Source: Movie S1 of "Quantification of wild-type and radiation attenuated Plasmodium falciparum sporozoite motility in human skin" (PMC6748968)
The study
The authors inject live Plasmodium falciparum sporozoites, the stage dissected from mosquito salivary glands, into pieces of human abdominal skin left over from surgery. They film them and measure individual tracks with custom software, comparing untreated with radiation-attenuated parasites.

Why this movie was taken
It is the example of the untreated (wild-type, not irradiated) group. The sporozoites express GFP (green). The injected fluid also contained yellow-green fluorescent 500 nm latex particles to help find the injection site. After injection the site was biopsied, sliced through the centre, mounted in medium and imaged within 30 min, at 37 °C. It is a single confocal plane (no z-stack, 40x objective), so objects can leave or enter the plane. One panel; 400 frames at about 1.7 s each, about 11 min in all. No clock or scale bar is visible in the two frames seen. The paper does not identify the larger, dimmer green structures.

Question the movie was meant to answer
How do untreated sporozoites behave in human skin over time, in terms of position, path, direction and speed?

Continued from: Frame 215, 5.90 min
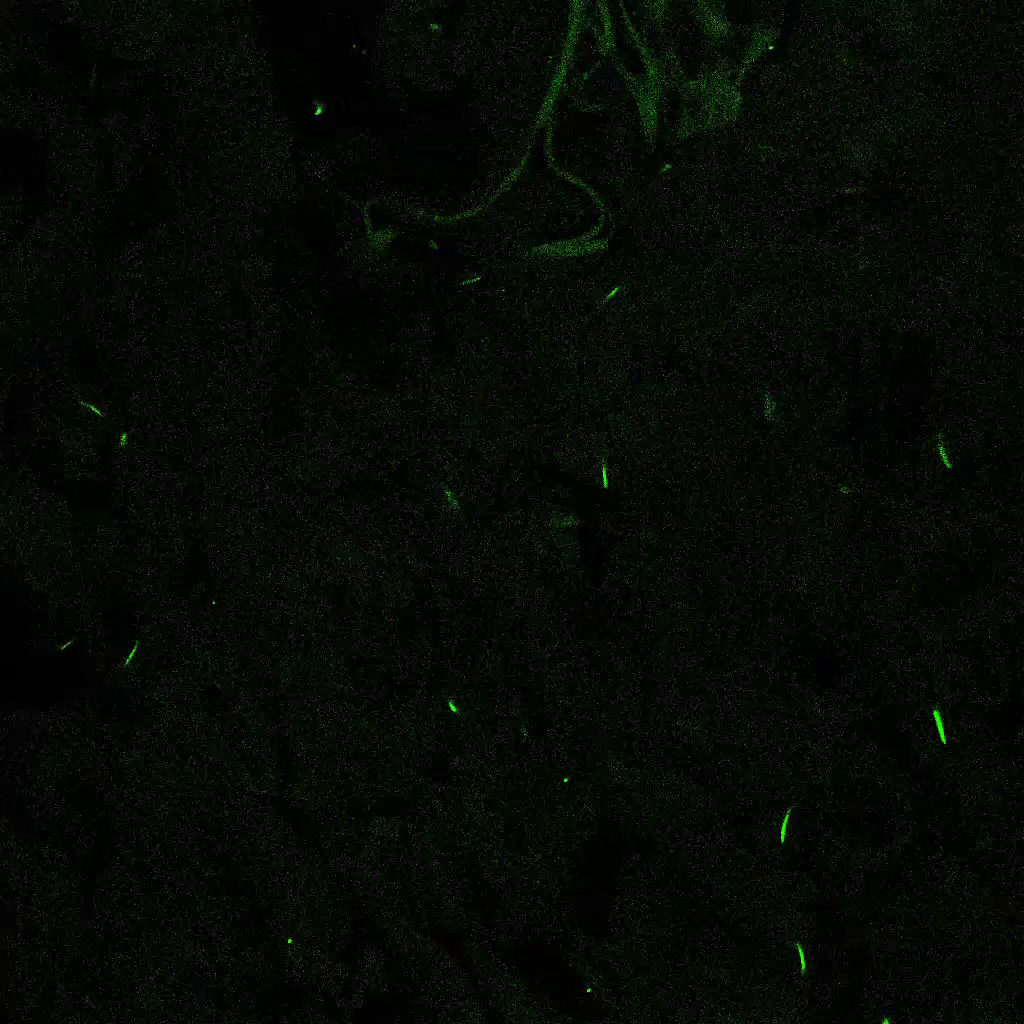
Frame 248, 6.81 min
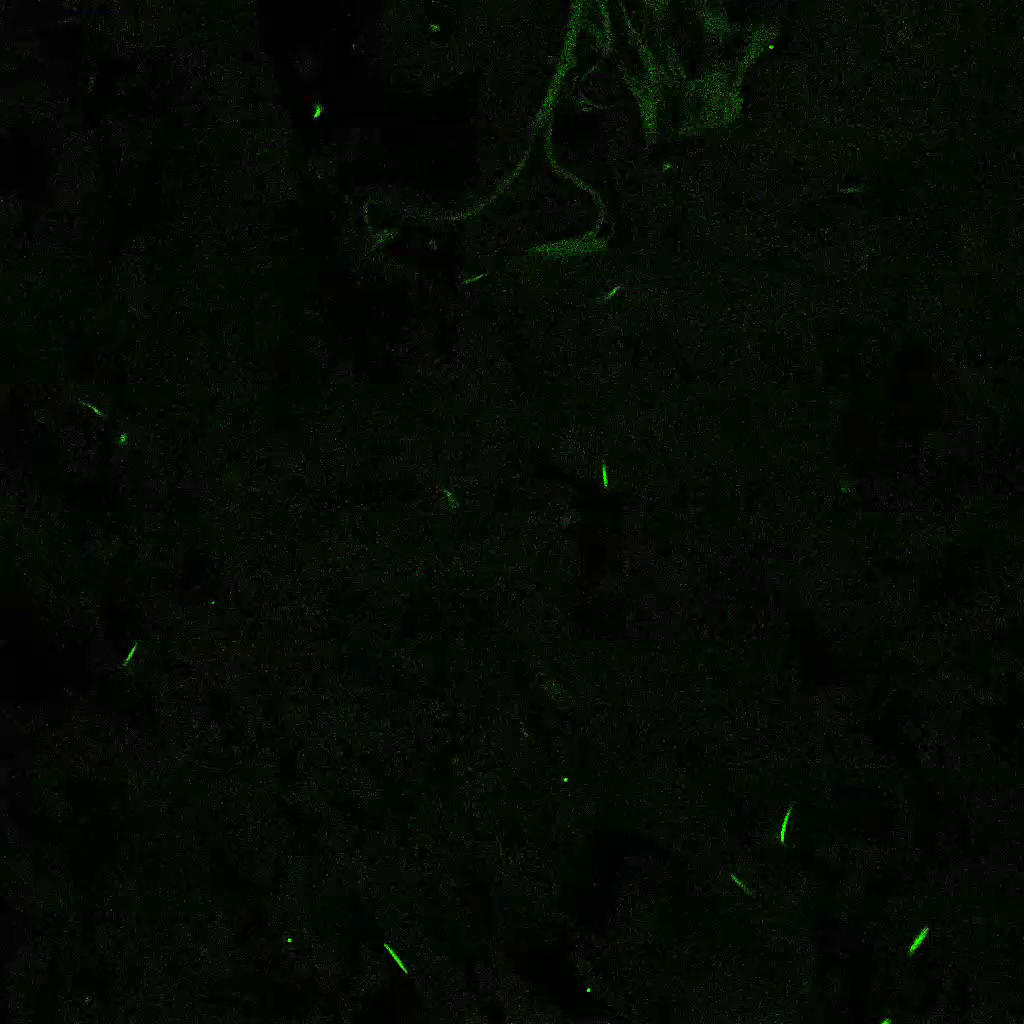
Gliders keep crossing this plane beside a largely immobile group: about eight sporozoites hold position throughout these 55 s. The right-edge glider covers over two body lengths in its first 10 s, near 2.5 µm/s (assuming an 11 µm body), then vanishes within 8 s, probably diving.

The faint parasite beyond the right-hand gap shows that leaving focus need not mean stopping. It sharpens midway, dims and disappears after about 40 s, averaging roughly 1.4 µm/s along a gently bent path, probably skimming obliquely through the plane.

Near the bottom, one parasite waits about 10 s, travels roughly two and a half body lengths while dim, then settles. Another lengthens into view and halts, so surfacing need not bring sustained in-plane gliding. A third holds for about 10 s, then surges near 2 µm/s.

The bright point in the dark space beside the strand stays put but is nearly twice as long as the fixed compact points elsewhere, and its outline keeps changing while theirs does not. It is therefore probably a tilted sporozoite, not latex. The rod in the dark space at the far left dims out of view.

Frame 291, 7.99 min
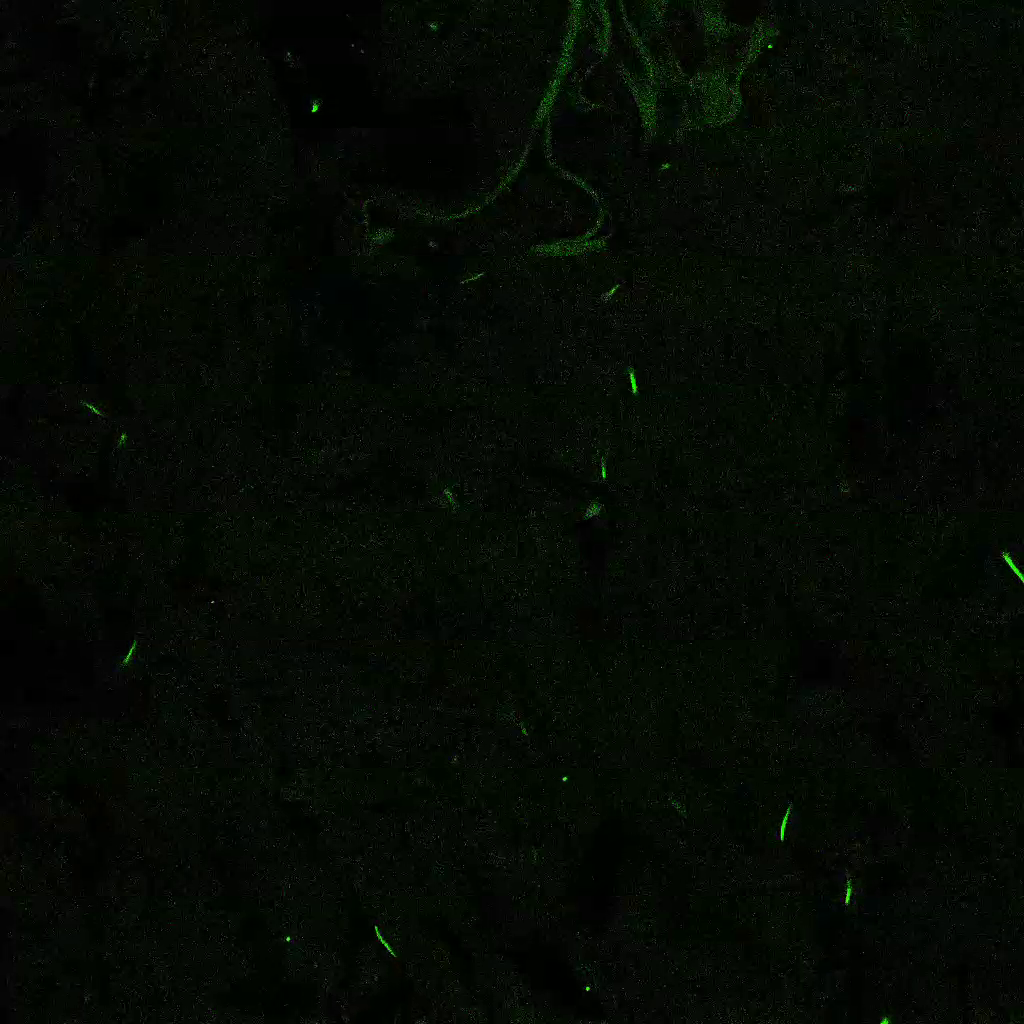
New gliding sporozoites keep surfacing among the immobile ones, including in the middle of the tissue.

One parasite emerges beside the tip of the stationary curved cell, advances about one body length, then swings its axis through a hook into a sharply new heading. Its front slows from roughly 1 to 0.2 µm/s (assuming an 11 µm body), so matrix probably deflects and resists it, though its shortened outline midway suggests tilting too. A fainter neighbour glides the opposite way for over two body lengths at about 1.3 µm/s, slows a little, then dims to a smear that shifts little, probably lingering just off-plane.

At the bottom, one parasite shifts half a body length in about 12 s, bending slightly, then holds for over 45 s. The bright cell at the lower right glides about two body lengths and vanishes. Several others appear for only 10–25 s, consistent with oblique crossings, but their identities cannot be linked across gaps. At least seven still hold position.

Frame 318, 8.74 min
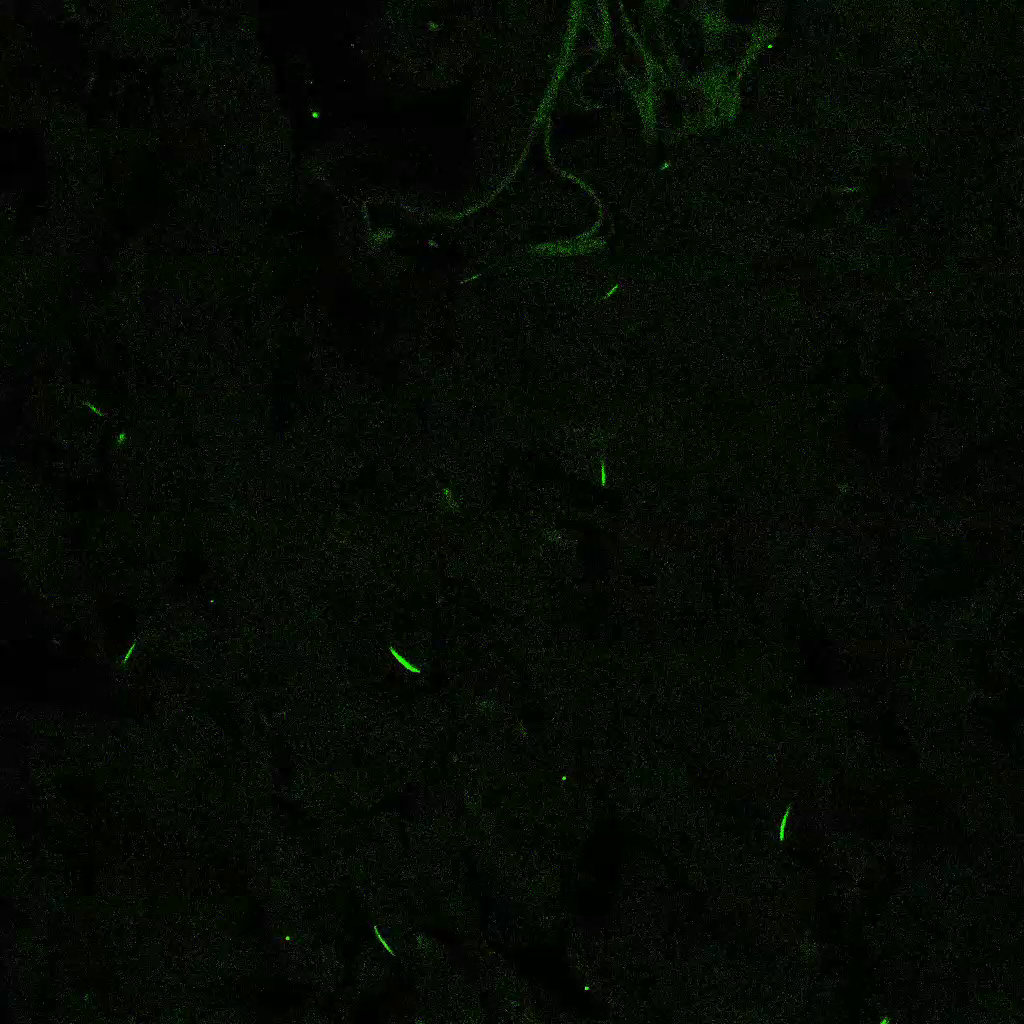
The gliding sporozoites empty out of this plane, leaving mostly immobile ones, until a new parasite surfaces at the end. The cell below the strand's right end vanishes within 7 s, and the bright parasite beside the stationary curved cell barely shifts for 15 s and then disappears; both probably left by tilting or diving. The one at the right edge of the field leaves differently: it bends through roughly 60° within about 5 s and glides back out across the field's border. For roughly 20 s none clearly glides. This need not mean the motors are failing, because a single plane loses motile cells and keeps stationary ones. In the last 8 s a bright, full-length, gently curved parasite appears left of centre, so parasites are still moving into the plane.

About eight others hold position. The one at the central dark gap is missing for a moment and then reappears in the same place, so it probably dipped slightly rather than travelled. In the dark space beside the strand, the bright spot rounds up and shifts only slightly, as a tilted sporozoite turning end-on would.

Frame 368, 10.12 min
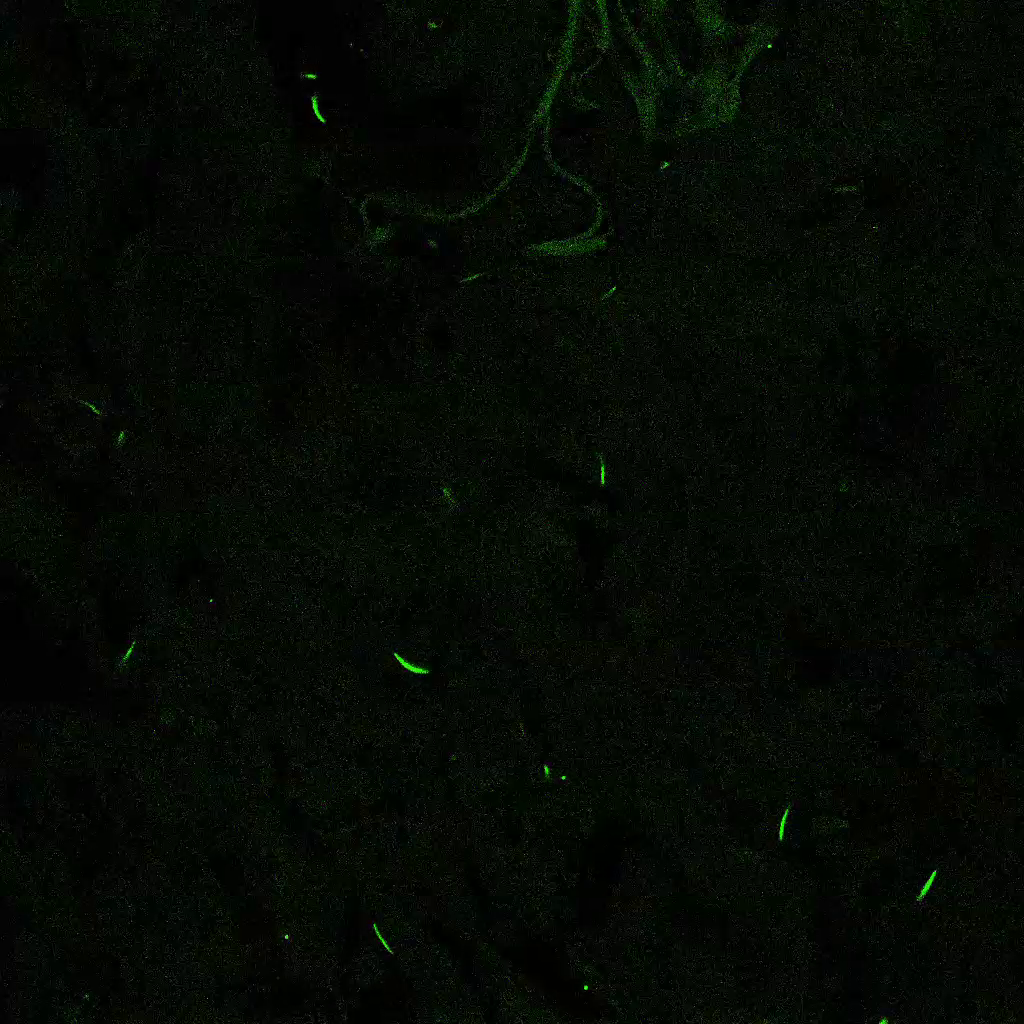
Sporozoites keep gliding into this plane after the lull, so the earlier emptying did not mean that their motors were failing. One enters at the field's right edge, slows, then curves through roughly 180° as a dim smear and leaves by the same edge within about 40 s. The loop is only about a body length wide, with no gap margin visible, so natural curvature can probably turn a cell within tissue.

A tilted parasite surfaces at the lower right and works inward toward the stationary curved cell, pausing once as a compact body. It lengthens into a bent rod, nearly stalls, and fades to a smear. A full-length body appears farther out while the bent rod is still visible, so it is a second cell. Another parasite hooks below the strand near 1.6 µm/s (assuming an 11 µm body), reaches a stationary cell and disappears, probably diving.

The bright newcomer left of centre shifts and bends slightly within 13 s, then holds for over a minute. In the dark space beside the strand, the bright spot elongates into a curved, full-length rod with a short body above it, confirming a sporozoite there, unless a second cell slid over the spot. About eight others stay immobile.

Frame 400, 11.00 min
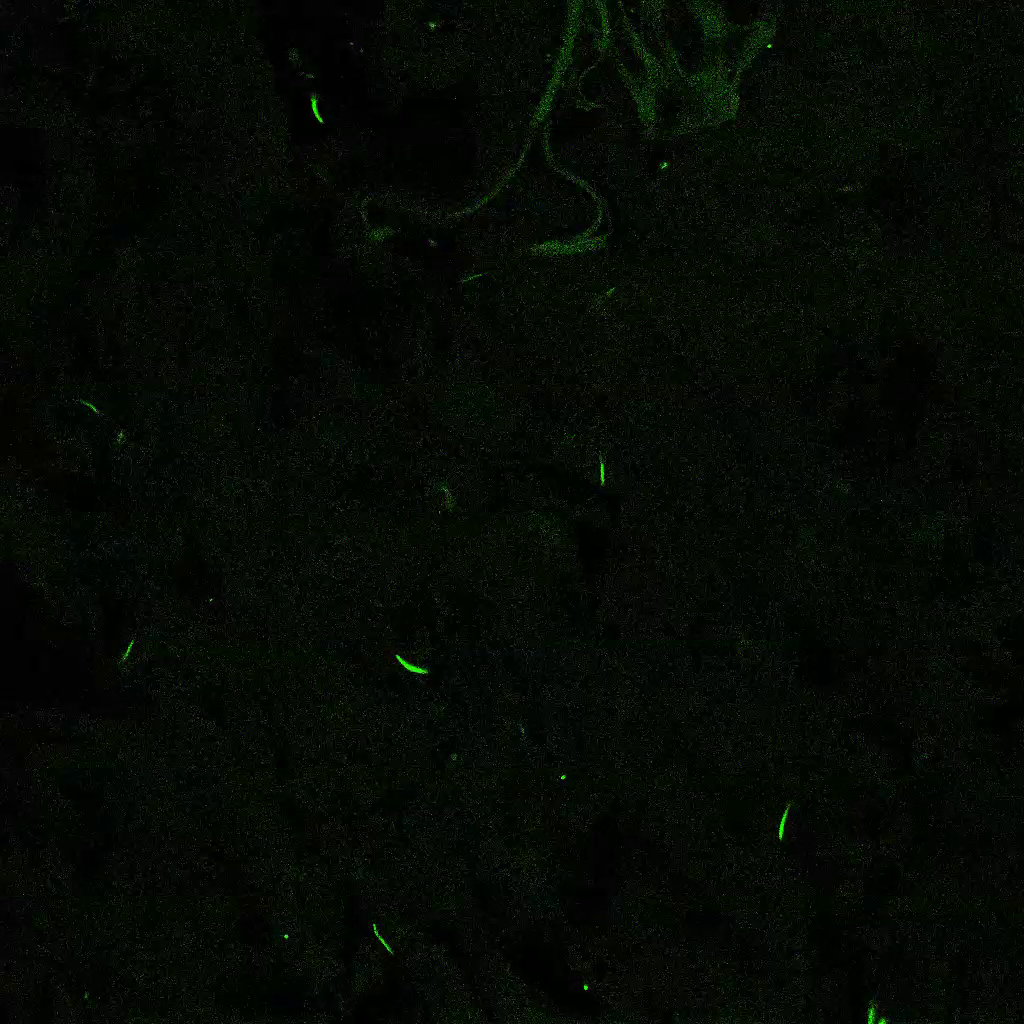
Sporozoites still glide, turn and stall at the end of the film, 11 min in, so the untreated population stays mixed. Beside the stationary curved cell, a parasite surfaces where another had just faded and may be that cell. It swings through about 140° with its body bent along the turn, near 2 µm/s (assuming an 11 µm body), dips to about 1 µm/s, recovers and fades. No margin is visible there, so natural curvature may contribute.

The full-length body farther out slows from nearly 2 to below 0.5 µm/s, then jumps backward along its own axis by about half a body length in under 2 s. Its front grip may have failed and let stretched matrix recoil, though a second cell surfacing on the same line is not excluded. After holding about 8 s it runs forward over two body lengths, near 3 µm/s, to the field's edge. Another parasite holds for about 15 s, restarts near 2 µm/s and dims to a smear.

In the dark space, the short body fades and a smear appears nearby while the curved rod stays, favouring two separate cells. About nine parasites hold position, including the newcomer left of centre, still for nearly 2 min; whether they are paused, trapped or damaged remains unresolved.

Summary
Sporozoites must cross the dermal matrix to reach a blood vessel. Work on sporozoites in general shows that they glide using an actin-myosin motor that pulls surface adhesins rearward. In this human skin the untreated population was mixed throughout. About eight GFP-expressing parasites held position from 0 to 11 min, while others glided past. Gliders usually moved at about 1–2 µm/s, with bursts near 3 µm/s and spells of near-arrest (assuming an 11 µm body). P. falciparum in living mouse skin averages about 1.5 µm/s (PMC8033530).

Early gliders took nearly opposite paths (by 2.37 min), which argues against drift or flow. Several hooked and turned between 3.6 and 5.1 min, some beside dark gaps. One cell restarted at 4.05 min after more than a minute still, and another at 5.38 min after nearly stalling for most of a minute. Motile cells kept entering and leaving the plane, and faint smears showed several still gliding just outside it. They thinned out around 8.7 min, but others surfaced afterwards, and cells were still turning and stalling at 11 min.

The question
The movie answers the question partly. Some untreated sporozoites glide along gently bent or sharply turning paths with no shared direction, changing speed within seconds; others keep their place. The 0.00 and 11.00 min frames show the persistent stationary group. At 4.05 and 4.85 min, a parasite travels along the central gap and another rounds the right-hand gap. At 5.90 min, a sharp parasite near the right edge of the field is in the middle of a sustained run. One fast cell that entered at 3.1 min can be followed, mostly as a dim smear, to the strand by 4.5 min.

Full paths, three-dimensional speeds and the true motile fraction remain unknown, because a single plane loses gliders and keeps stationary cells. Most identities across gaps are uncertain, and the movie has no irradiated comparison.

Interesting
Pausing is reversible. Parasites restarted after about a minute, at up to 2 µm/s, and a point fixed for 4.7 min probably tipped over into a rod. Near the end (10.6 min) one stalled cell apparently slipped back half a body length before running on near 3 µm/s. Adhesion, motor activity or matrix could limit movement. I am confident of the pauses, but not of their cause. Fast z-stacks with a calcium reporter and labelled collagen would help separate these.

Some gliders curved beside dark gaps, and one rounded most of a margin before turning away. Gap edges may guide them, but near-180° turns also occurred with no visible margin, beside the strand before 1 min and at the field's right edge near 9 min. Natural curvature may therefore suffice, and my confidence in guidance is low. Three-dimensional tracking with matrix imaging, or gels with defined channels, would test it.

Many persistently stationary parasites look shorter and dimmer than the bright gliders. They may be damaged and losing GFP, or simply tilted. My confidence is low: some dimmed by roughly a fifth over the film, from bleaching, GFP loss or slow focus drift, while the stationary curved cell did not dim. A membrane-integrity dye with z-stacks would distinguish these.

